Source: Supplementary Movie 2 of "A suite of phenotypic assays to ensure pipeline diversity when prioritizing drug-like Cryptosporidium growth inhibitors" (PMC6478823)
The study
The authors grow the intestinal parasite Cryptosporidium parvum (Iowa isolate) in HCT-8 cells, a human ileocecal adenocarcinoma line, and build microscopy assays that test how compounds affect different steps of the parasite's life cycle.

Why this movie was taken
It is the DMSO (vehicle) control, matched to a separate movie of cultures given an allopurinol-based test compound. A nearly confluent cell layer was infected with oocysts triggered to excyst; after 3 h it was gently washed to remove oocyst shells and DMSO was added. This is live transmitted-light microscopy in greyscale, with no fluorescent marker, in a single panel. The objects of interest are parasitophorous vacuoles, the compartments that hold the parasites in host cells; none is labelled in the frames. 40x dry objective; scale bar 10 µm. The printed clock runs from 0:00:00 to about 3:00:01 (h:min:s) over 13 frames, about 15 min apart if evenly spaced (the methods state 20 min). How clock zero relates to infection is not stated.

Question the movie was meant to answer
What happens to the parasite vacuoles over time without an active compound?

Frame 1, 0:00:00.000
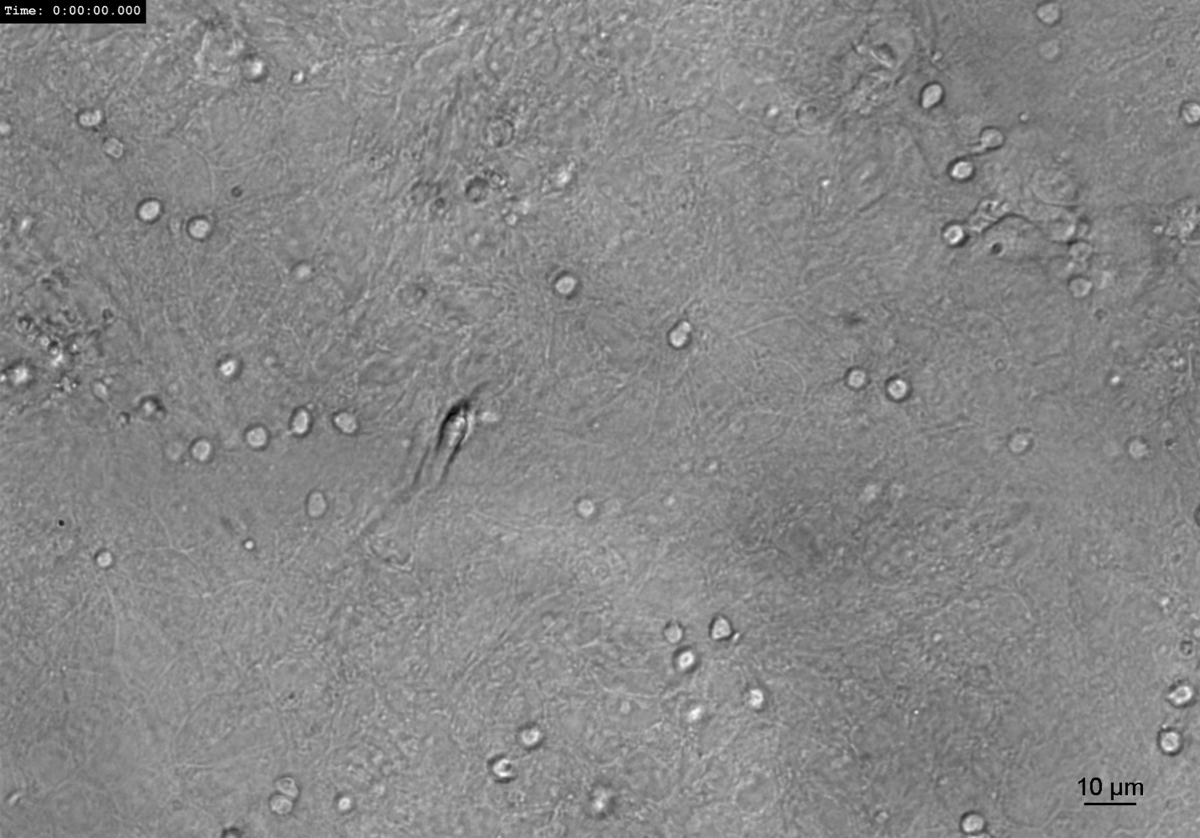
The human HCT-8 layer is hosting *Cryptosporidium parvum* in small vacuoles that probably sit at the cells' upper surface. Other work shows that sporozoites released from oocysts glide onto an epithelial cell and make it wrap them in its own apical membrane. The parasite is then enclosed but stays outside the host cytoplasm, separated from it by a host actin-rich pad and a feeder organelle through which it probably takes up nutrients. Inside, a rounded trophozoite grows and divides its nucleus to become a meront, typically forming eight merozoites that break out and invade new cells. This vehicle control asks how far that cycle runs without an active compound, so vacuole growth, internal division, rupture and new vacuoles are the events to follow.

At clock zero infection is already established: dozens of sharply refractile, round to oval bodies, about 4–5 µm across, are scattered singly and in small groups over a nearly continuous host layer. Their size fits trophozoites or immature meronts, but unlabelled, one frame cannot stage them or exclude leftover oocysts of similar size. Fainter bodies may simply lie at other focal depths, and at mid-height of the field some pale neighbours, about 5 µm to the side, are probably duplicate images of one vacuole. Granular patches and one dark-edged, spindle-shaped cell suggest some local host damage or retraction, whose cause is unknown.

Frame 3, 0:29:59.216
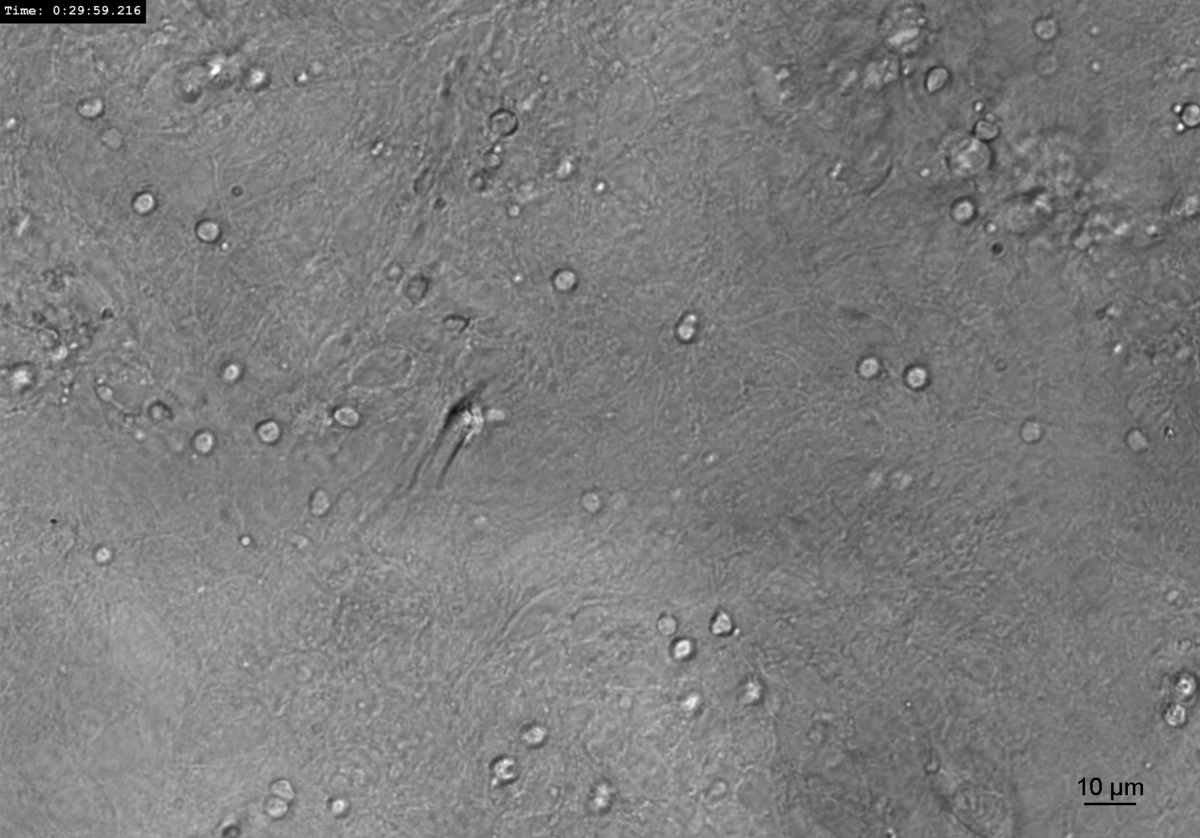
Most parasites are holding in their vacuoles without obvious growth, while a few vacuoles are lost abruptly and the first loss comes with a host-cell swelling. In the row beside the spindle-shaped cell, one vacuole collapses within 15 minutes into an irregular strand next to its neighbour, and in the same interval a pale, smooth balloon about 11 µm wide rises against the strand. By 30 minutes the balloon is gone and only granular residue is left. Another vacuole, low in the field, is intact at 15 minutes and gone by 30. Merozoite egress would explain these losses: in this paper's companion movie, vacuoles rupture, curved zoites scatter and a host balloon expands, all between frames 5 minutes apart. No released parasites are resolved here, so membrane failure or detachment remain possible.

Near the granular host patch toward the upper right, host cells become rougher, a large rounded body appears and some vacuoles can no longer be identified, suggesting local host-cell swelling or death. Elsewhere, neighbouring vacuoles shift together by a few micrometres, probably carried by the host cells they are anchored to, since enclosed parasites do not glide. Without compound, then, vacuoles are mostly stable over half an hour, but not all persist.

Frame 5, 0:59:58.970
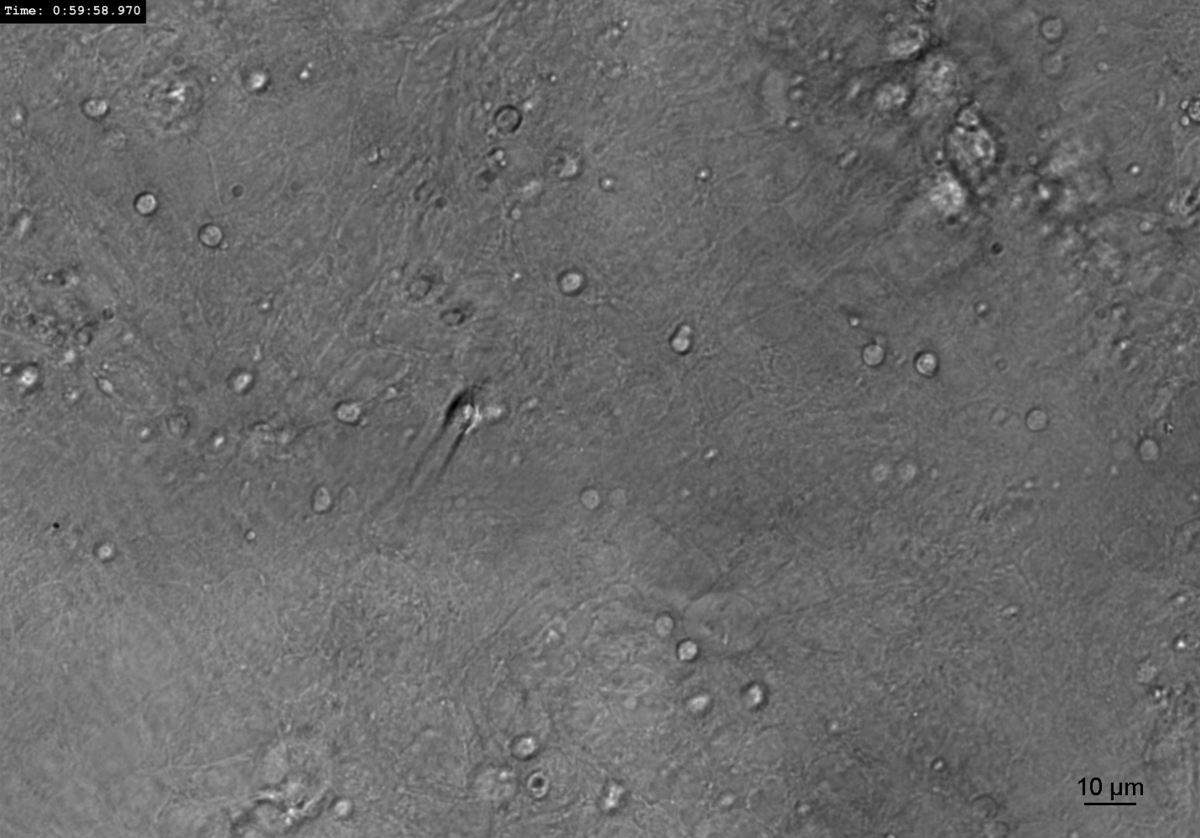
The infection now seems to be turning over: several vacuoles open or fail, and the layer gains its first candidates for new parasites. Beside the spindle-shaped cell, a vacuole intact at 30 minutes is a granular patch by 45, and its neighbour is reduced to a small bright remnant by 60. A touching pair low in the layer, intact at 45, is also gone by 60, replaced by rough host material. In the lower-middle group, one vacuole intact at 45 is gone by 60, and a smooth swelling about 13 µm wide occupies its site. Loss and host swelling fall within the same interval, so which comes first is unclear.

At 45 minutes, a slender, slightly curved body about 4 µm long, the size and shape of a merozoite or sporozoite, lies beside two intact vacuoles. By 60 a small round body sits there instead, as if the zoite had invaded and begun rounding into a trophozoite. Similar small bodies appear elsewhere, including several on layer between the centre and the rough upper-right patch that had looked bare at 30 minutes. Debris could mimic this, but egress and reinvasion are now more plausible. Most remaining vacuoles show no clear growth.

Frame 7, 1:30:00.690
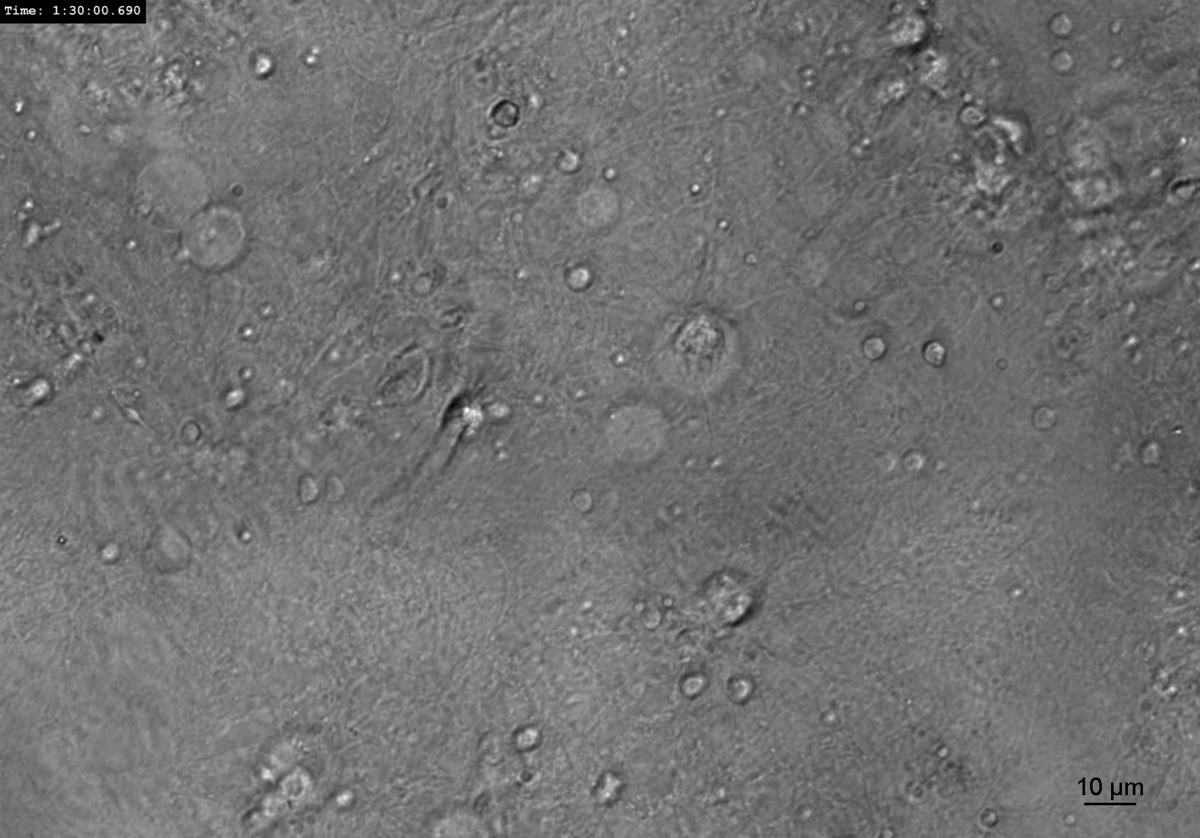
Host cells are now failing in step with vacuole loss, which fits merozoite egress tearing the host's apical membrane, while more small bodies settle on the layer. In the middle of the layer, a vacuole intact at 60 minutes is gone by 75, its site occupied by a retracted, sharp-edged cell. By 90 that cell has a condensed granular core inside a smooth balloon about 15 µm across, as if ions and water entered through a damaged membrane and lifted it off the cytoskeleton. Two vacuoles in the upper left survive to 75 minutes, then by 90 are gone, with pale spheres 12–14 µm wide in their place. Frames 15 minutes apart do not show whether the parasite leaves first or the host fails first, although in the central cell the balloon itself develops after the vacuole has gone. Host death from another cause could still eject parasites, and some balloons have no clear preceding vacuole.

Between the central cell and the rough upper-right patch, three new round bodies with rims about 2.5 µm wide appear by 75 minutes and a fourth by 90. All three seen at 75 are still there at 90, shifted by less than 2 µm. Staying put like this is what newly invaded zoites rounding into trophozoites would do, and less like drifting debris. Several older vacuoles persist without obvious growth, so the infection is not synchronous.

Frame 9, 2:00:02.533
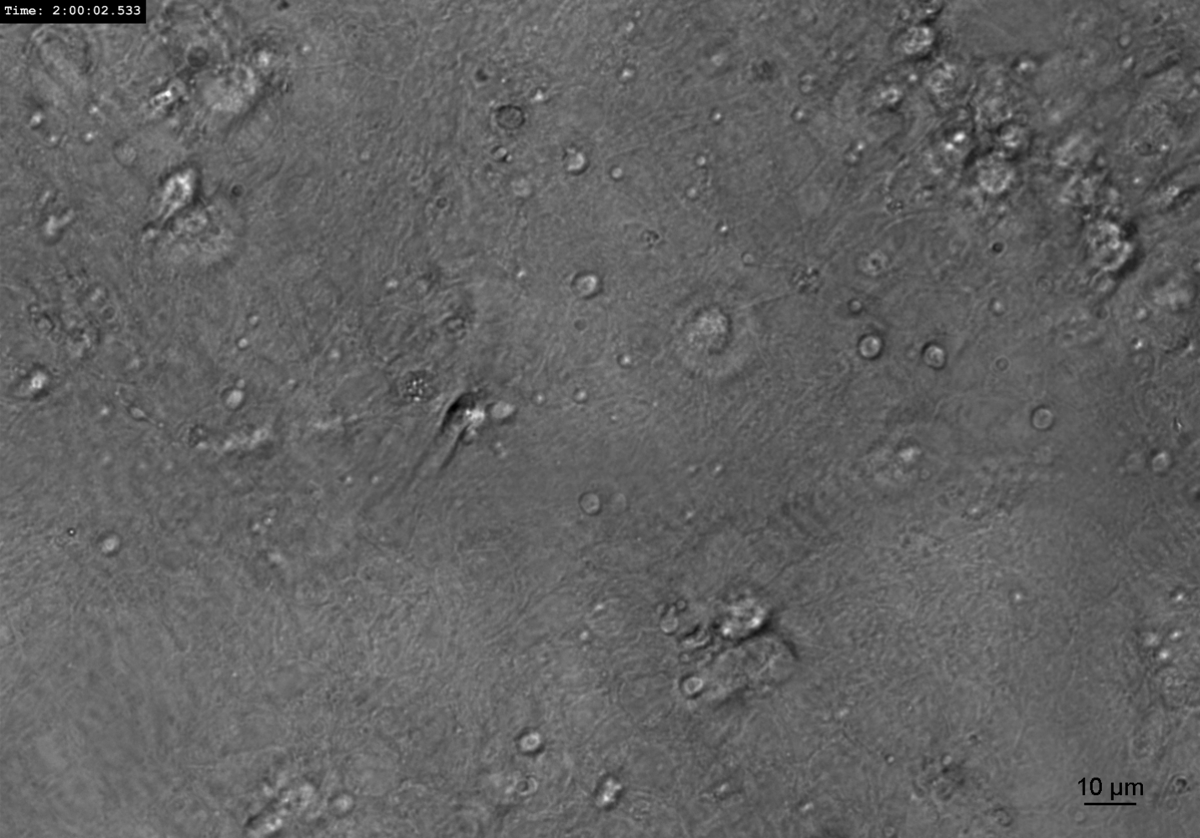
The older parasites keep disappearing in abrupt, local losses, while the small bodies that arrived earlier stay in place. One vacuole on the right and one below and left of the spindle-shaped cell are intact at 1:45 and gone by 2:00. Each looks like a close pair, but the partner repeats its outline at a fixed distance of about 5 µm and is probably a duplicate image, so each counts as a single parasite. The right-hand loss leaves a granular patch with a faint halo, consistent with the host cell failing at the same site. In the lower-middle pair only one vacuole is lost, as a rough, swollen host body spreads over its site.

Several pale balloons vanish within 15 minutes, so they are probably short-lived blebs that burst or detach. The central balloon fades to a ruffled halo around a rounded granular core, consistent with host lysis.

Beside the spindle-shaped cell, a round outline at 1:45 is replaced by a roughly 6 µm cluster of granules, either a parasite packed with merozoites or a fragmenting host cell. No release is resolved. Between the centre and the upper right, the small round bodies seen at 1:30 are still anchored, as expected of parasites that have settled on host cells; surviving large vacuoles show no clear growth.

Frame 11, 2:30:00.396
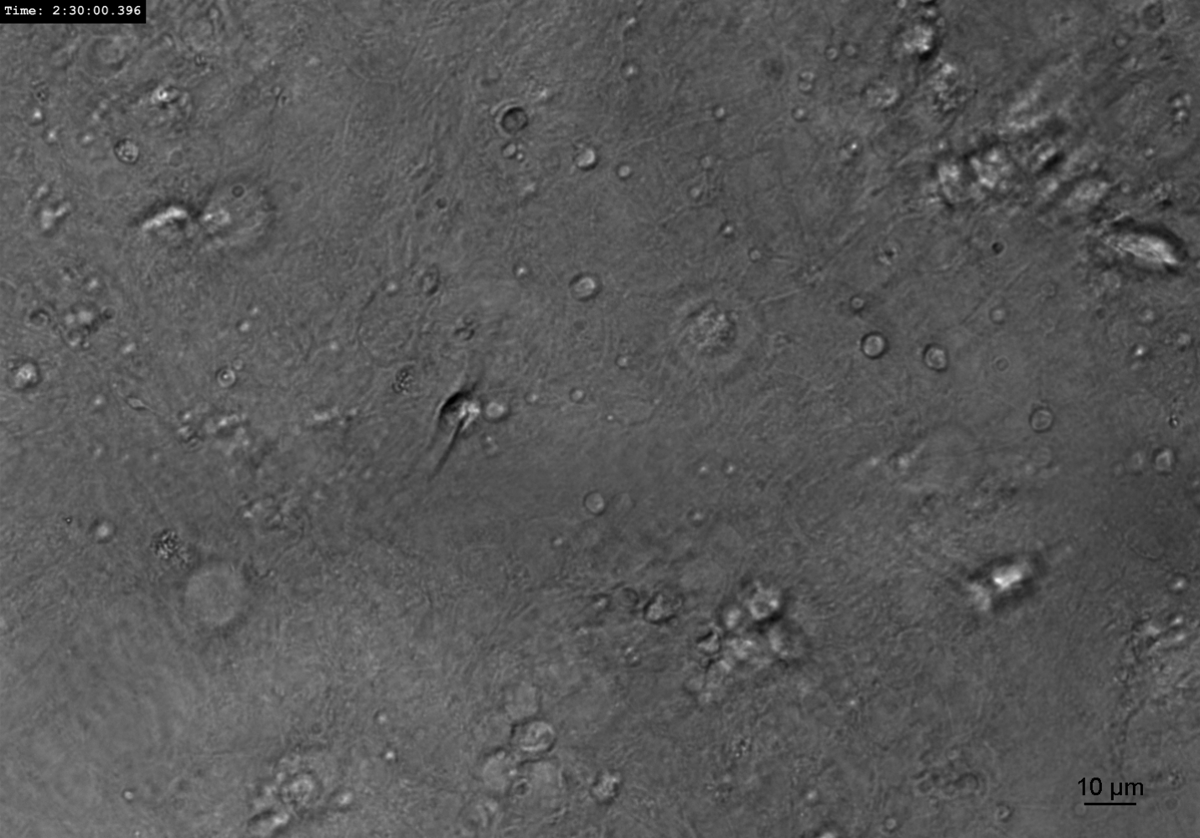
Parasite vacuoles and host cells continue to fail together, but some parasites now show possible signs of internal maturation. Low in the layer, a vacuole intact at 2:00 is reduced to a bright remnant by 2:15, flanked by pale balloons. By 2:30 a rough rounded body sits among them, consistent with host blebbing with parasite loss. The lower-middle host cell breaks into rounded lobes, and its remaining vacuole is no longer identifiable. A sharp-edged, highly refractile cell also appears at lower right by 2:30, where the layer had been smooth and held no obvious vacuole, so it is probably a loose or rounding host cell rather than a product of parasite exit.

In the upper left, a faint smooth body becomes sharply granular, as expected if a meront were forming merozoites, though refocusing could contribute. A new granule cluster appears at left by 2:15, with a 12 µm balloon nearby by 2:30, while the cluster beside the spindle-shaped cell shrinks. Merozoite dispersal or breakdown of a dying cell could explain that shrinkage; no free merozoites are resolved. Several central and right-hand vacuoles remain stable, and the small bodies between the centre and the upper right are still in place.

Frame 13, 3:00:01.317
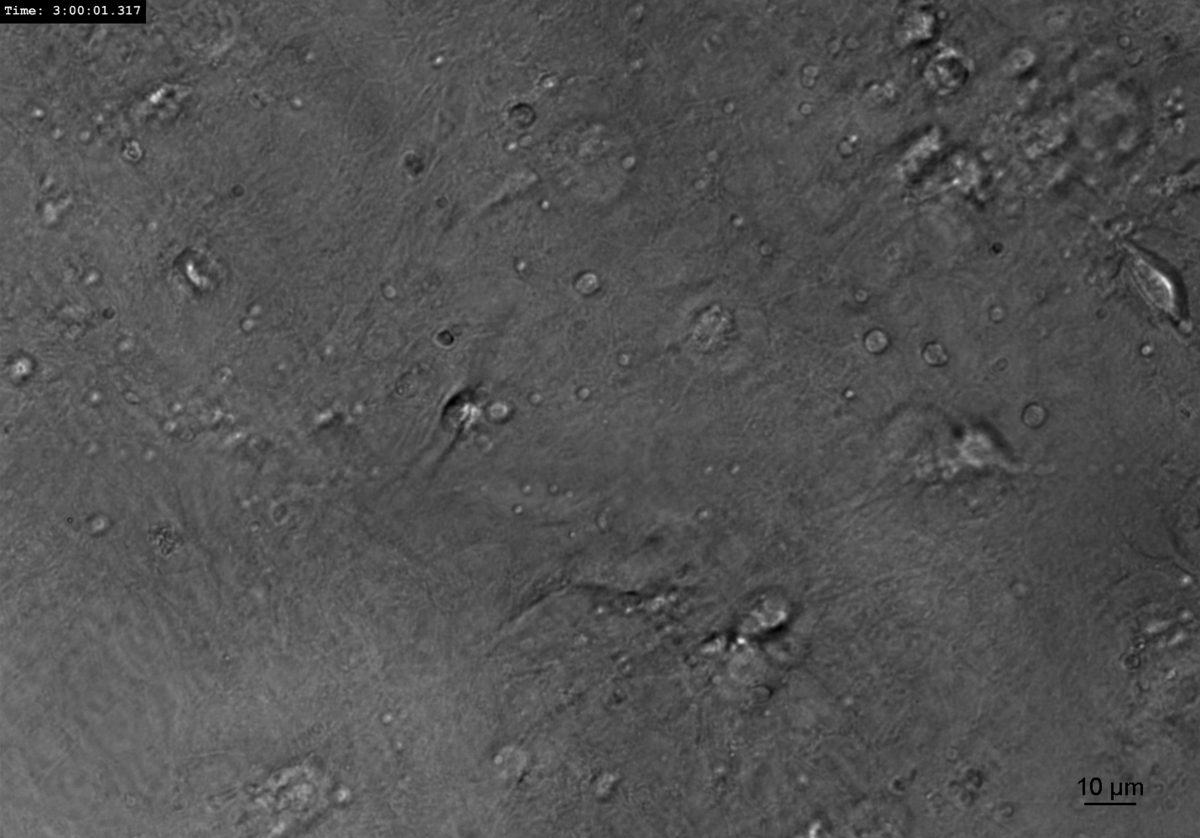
Vacuole loss continues to the end of this untreated control, while the small bodies that settled earlier persist and now look slightly larger. Above centre, a vacuole intact at 2:45 is gone by 3:00, and a balloon about 15 µm wide with a granular core covers its site. Both changes fall in one interval, which fits egress rupturing the host cell but does not show the order. A second vacuole, near mid-layer, shrinks to a crescent remnant, leaving several 1–2 µm bodies nearby. These could be dispersed merozoites, but debris looks the same and rupture itself is not seen. A third goes at the right. The granular cluster beside the spindle-shaped cell fades without a resolved release, while the granular upper-left body stays in place, so its maturation remains unproven. The sharp-edged cell at lower right has travelled about 25 µm since 2:30, so it is loosely attached or migrating.

Between the centre and the upper right, seven tracked small bodies are all still present; their rims measure about 3 µm, against about 2.6 µm at 1:30, while a nearby large vacuole has not widened. That fits young trophozoites filling new vacuoles, although focus drift could account for part of so small a change.

Several large vacuoles persist without clear growth. Without compound, then, parasites turn over asynchronously, and old vacuoles are probably being replaced by smaller new ones, though neither release nor entry is seen directly.

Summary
*Cryptosporidium parvum* lives in a vacuole that, from other work, lies under the host's apical membrane but outside its cytoplasm. There it feeds, divides into merozoites and must break out to infect again. At 0:00 the HCT-8 layer carries dozens of 4–5 µm bodies that fit trophozoites or meronts. By 0:30 most are unchanged, but a few have been lost within single 15-minute intervals, one of them (0:15) beside an 11 µm host balloon. By 1:00 more are gone, and small round bodies, probably new parasites, have appeared. Around 1:15–1:30 host cells retract, and pale balloons 12–15 µm wide form where some vacuoles had been, consistent with membrane damage and swelling, while further small bodies settle between the centre and the upper right. Losses continue at scattered sites (2:00), and host cells near the lower middle break into rounded lobes (2:30). By 3:00 only a minority of the original large vacuoles remain, with no clear growth, but the small bodies are still in place. The parasites therefore leave or fail asynchronously, part of the host layer deteriorates with them, and smaller vacuoles probably take their place.

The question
Without an active compound, most vacuoles visible at 0:00 disappear by 3:00, abruptly and at different times, while new small bodies appear and persist. The frames at 0:00, 1:00, 1:30 and 3:00 show both trends. This agrees with the authors' description of vacuoles rupturing and 2–3 smaller ones forming nearby. Egress is the likeliest explanation for many losses, because host balloons rise at the same sites, a curved zoite-sized body at 0:45 is replaced by a round one at 1:00, and the companion movie shows rupture, free zoites and a balloon within 5 minutes. Rupture, merozoite release and entry are not resolved here, and detachment, host death or focus changes could explain other losses. In the matched compound movie most large vacuoles stay to 3:00 with few balloons, so the turnover and much of the host damage probably depend on parasite exit. Uninfected cells would still be needed to prove that.

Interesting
First, host balloons and vacuole losses share the same 15-minute intervals and sites (0:15, 1:30, 3:00). Egress may breach the host membrane and let the cell swell. Confidence is moderate for the link and low for the order. Imaging infected and uninfected layers every few seconds with a membrane-impermeant dye and a parasite reporter would test it, and would also expose light damage.

Second, the vacuoles lost here were probably already mature at clock zero. In other cultures, a meront takes about 12.6 hours from invasion to egress, and about 2.8 hours from its last nuclear division to egress (PMC9015140). Three hours is therefore too short to watch a new parasite complete its cycle, which would also explain why survivors do not visibly grow. Confidence is moderate, because the infection time at clock zero is unknown. A nuclear reporter would show how many nuclei each vacuole holds before it is lost.

Third, small bodies settle between the centre and the upper right, mostly from 1:00 to 1:30. Seven that were followed stay anchored to 3:00, and their rims go from about 2.6 to 3 µm. They are probably newly invaded parasites, but settled debris or host vesicles, and a change of focus, are not excluded. Confidence is moderate for persistence and low for growth. A fluorescent strain, with staining for the actin-rich pad beneath each body, would separate these possibilities.

